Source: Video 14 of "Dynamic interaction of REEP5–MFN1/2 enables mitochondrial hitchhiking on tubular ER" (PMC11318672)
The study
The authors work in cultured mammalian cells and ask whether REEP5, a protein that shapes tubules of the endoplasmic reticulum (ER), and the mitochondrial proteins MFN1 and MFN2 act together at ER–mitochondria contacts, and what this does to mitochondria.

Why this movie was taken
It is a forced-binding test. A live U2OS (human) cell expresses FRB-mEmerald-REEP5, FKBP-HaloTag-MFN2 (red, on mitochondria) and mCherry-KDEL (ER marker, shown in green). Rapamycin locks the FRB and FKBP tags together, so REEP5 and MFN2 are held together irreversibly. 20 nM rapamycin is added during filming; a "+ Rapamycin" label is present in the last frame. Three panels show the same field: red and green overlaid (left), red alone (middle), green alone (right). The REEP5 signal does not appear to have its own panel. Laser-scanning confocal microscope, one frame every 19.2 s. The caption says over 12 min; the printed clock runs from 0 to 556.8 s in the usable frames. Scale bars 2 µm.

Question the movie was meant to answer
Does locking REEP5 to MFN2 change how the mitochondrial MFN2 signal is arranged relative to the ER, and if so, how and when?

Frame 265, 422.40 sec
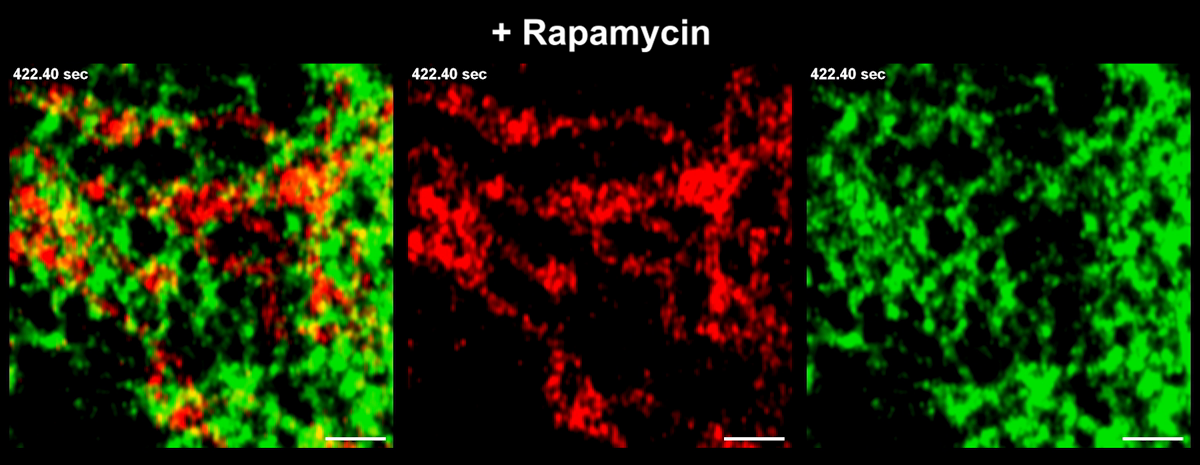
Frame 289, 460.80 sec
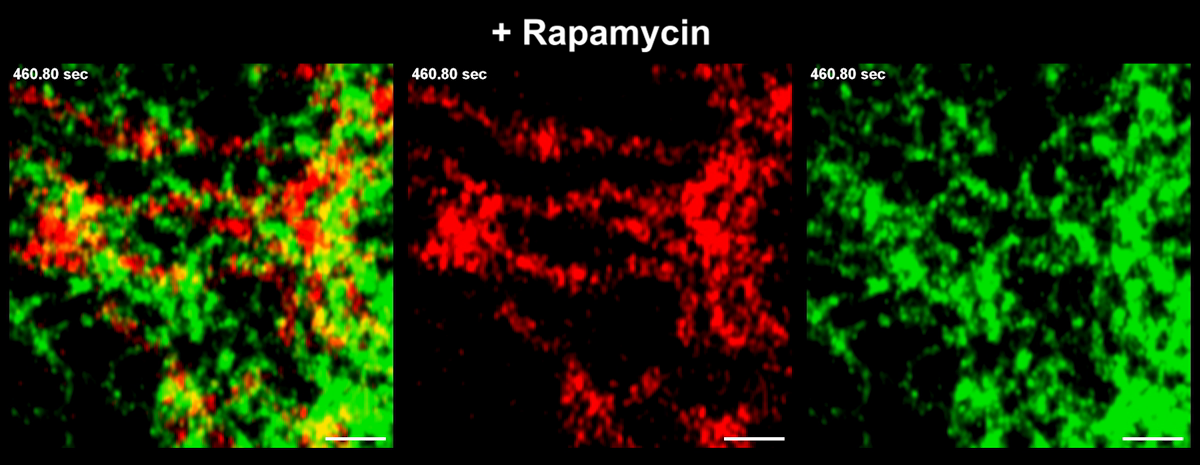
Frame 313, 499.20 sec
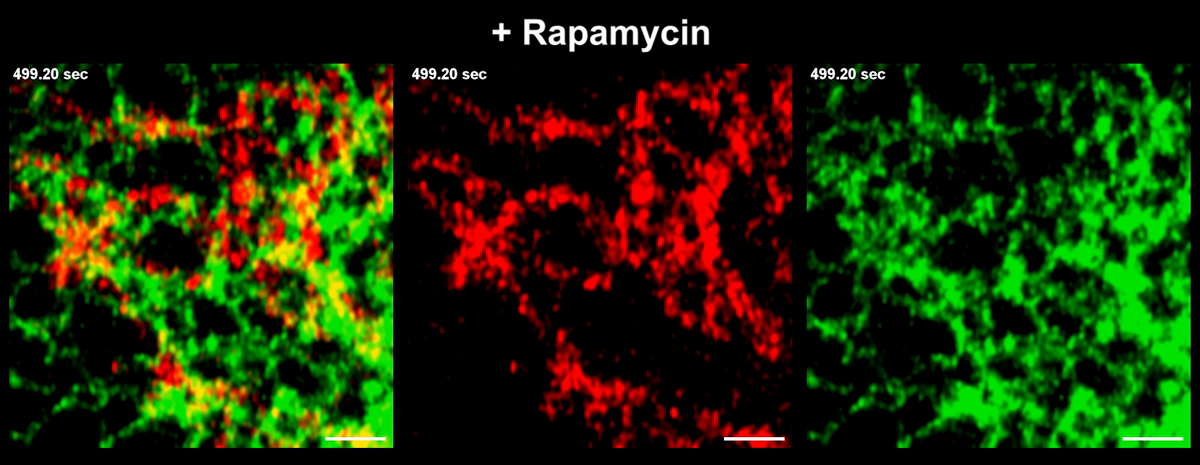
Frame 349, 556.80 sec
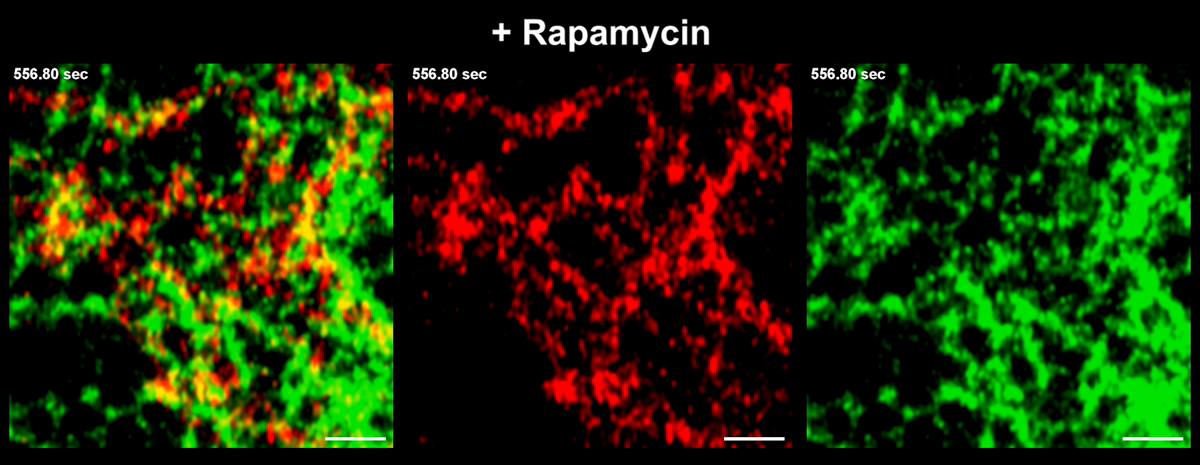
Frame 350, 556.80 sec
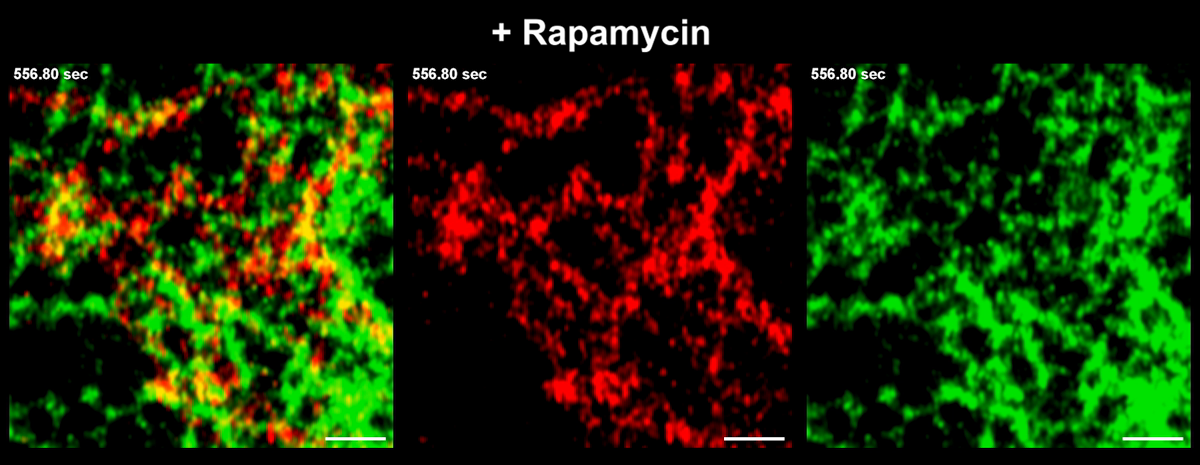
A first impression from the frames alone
MFN2 lines the edge of the dense ER, with some of the dense ER behind it left MFN2-poor. Seen: from about 422 s, and clearest at 499, 518 and 557 s, MFN2 forms a column along the mesh-facing margin of the dense ER. Parts of the thick ER immediately beyond that column carry little MFN2, although at 441–461 s MFN2 occupies more of it. Established: REEP5 favours curved membrane, meaning tubules and sheet edges, and is scarce on flat sheets. KDEL fills the lumen of both. Inference: if the dense ER is partly sheet-like, locked MFN2 would gather at the sheet–tubule border and not throughout the sheet. That would also explain why overlap with KDEL does not rise even if binding succeeds, because KDEL is the wrong reference for the REEP5 domain. Mitochondria merely stacking against a crowded region is the plain alternative.

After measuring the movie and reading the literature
Mitochondria line, and partly empty behind, dense ER
In one cell, a band of mitochondria really does stand along the edge of thick ER late in the movie, with a mitochondria-poor patch behind its middle part, but the band was traceable before that thick ER filled in, so sorting to an ER sheet edge is not shown.

The tests that would decide the mechanism, a REEP5 panel, a sheet marker and an untreated cell with an ER panel, cannot be run on these files. Video 16, the only DMSO comparison of this construct, shows mito-RFP for 17 s and no ER. What follows is one cell.

The picture is there. From 422 to 557 s a column of MFN2 stands on the mesh side of the dense ER in 8 of 8 time points. Behind its middle part lies an MFN2-poor patch: below the field in 6 of 8 late time points at y 90-200, including all five from 480 s, and filled at 442-461 s just as the first reader noted. An earlier average of mine hid this. The patch is local: MFN2 is not low behind the upper part (0 of 8), and whole-edge statistics are rarely beyond chance.

The interpretation is not supported. An MFN2 ridge can be followed from the first frame, drifting right to x 300-310, while KDEL behind it fills in only from about 346-422 s. The column rises first in 51 of 70 overlapping measurement settings, ties in 5 and follows in 14; the upper band is clear and the lower band, y 130-245, is mixed. A rim stands at a smaller dense patch at 0 s, before the label (69 against 21), weaker at 19 s; that is only two time points. In Fig. S2 H REEP5 and KDEL merge to white across the dense ER, and in Video 8 absolute REEP5 and mitochondria are both highest in the densest ER, though REEP5 per KDEL falls. KDEL may thus be an imperfect reference, but this does not show sorting to an edge.

One result goes against simple convergence. Behind the middle of the column MFN2 first rose, to 79-118 at 346-365 s, then fell to 16-48 at 480-557 s as the ER thickened. Mitochondria left, were pushed out, or went out of focus; both channels brighten and soften meanwhile. I therefore put convergence at 70%, crowding at 17%, focus at 7% and REEP5-guided sorting at 6%.

Of 5 other movies opened, only Video 13 (MFN1) is partly similar, low MFN1 in the densest ER both early and late. The paper describes more overlap with REEP5, without a plot, and no border. The nearest paper opened shows that perinuclear ER organisation sets mitochondrial distribution in U2OS cells; only the description of this one border is left as new.

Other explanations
1. Crowding or displacement: thick ER pushes mitochondria out (about 17%). FOR: MFN2 falls behind the column as KDEL rises in y 90-245; V13 dip. AGAINST: not at y 15-130 or 245-345; V8 shows the opposite.
2. Locked MFN2 gathers at a sheet-tubule border through REEP5 (about 6%, raised from 4% because the depleted patch is real and develops late). FOR: REEP5 favours curved membrane (established); the emptying follows the label by minutes; V8 REEP5/KDEL falls from 2.2 to 0.54 with KDEL density (display-scaled, still cyan image). AGAINST: the ridge can be followed from before the dense ER in the upper band; a rim at 0 s; absolute REEP5 in V8 rises with KDEL (57 to 126); the Fig. S2 H merge is white, so both signals are strong, in dense ER (near saturation, cannot exclude fine sorting); sheets cannot be identified by confocal.
3. Focus or display (about 7%): both channels brighten and soften; mitochondria may leave the plane behind the column. AGAINST: the column and the poor patch are both measured in the separate red panel.

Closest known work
PMC8732269 (passages opened), nearest: in U2OS, perinuclear ER organisation and microtubule glutamylation set mitochondrial distribution. Same: mitochondrial position goes with dense-ER position. Differs: knockouts, no REEP5-MFN2 lock, no border column. Left as new: only the description of one border column and a late local emptying in one cell.
PMC11318672 (source, opened): same movie, claims more overlap with REEP5, no border.
PMC6314542 (passages opened): apparent sheets contain nanoholes and clustered tubules; Rtn4 in nanoholes, absent from uniform sheet. Bears on the premise only.
PMC6063967 (passages opened): sheets and tubules hard to separate near the nucleus.
PMC10638097 (passages opened): ER-mitochondria linker enlarges contacts; no edge sorting in passages read.
PMC5081510 (abstract only): RTN4 on tubules and sheet edges.

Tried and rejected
My own earlier claim that ER behind the column is never MFN2-poor: withdrawn, it came from averaging over y. My earlier claim that the column is never later than the dense ER: withdrawn, 14 of 70 settings say later. My earlier claim that the refuting condition is largely met: narrowed to 2 pre-label time points. Mask profiles at two thresholds, shift/flip null, KDEL-matched comparison, MFN2-KDEL correlation near zero. Rigid stage drift rejected: red moves right while dense ER grows at the right.

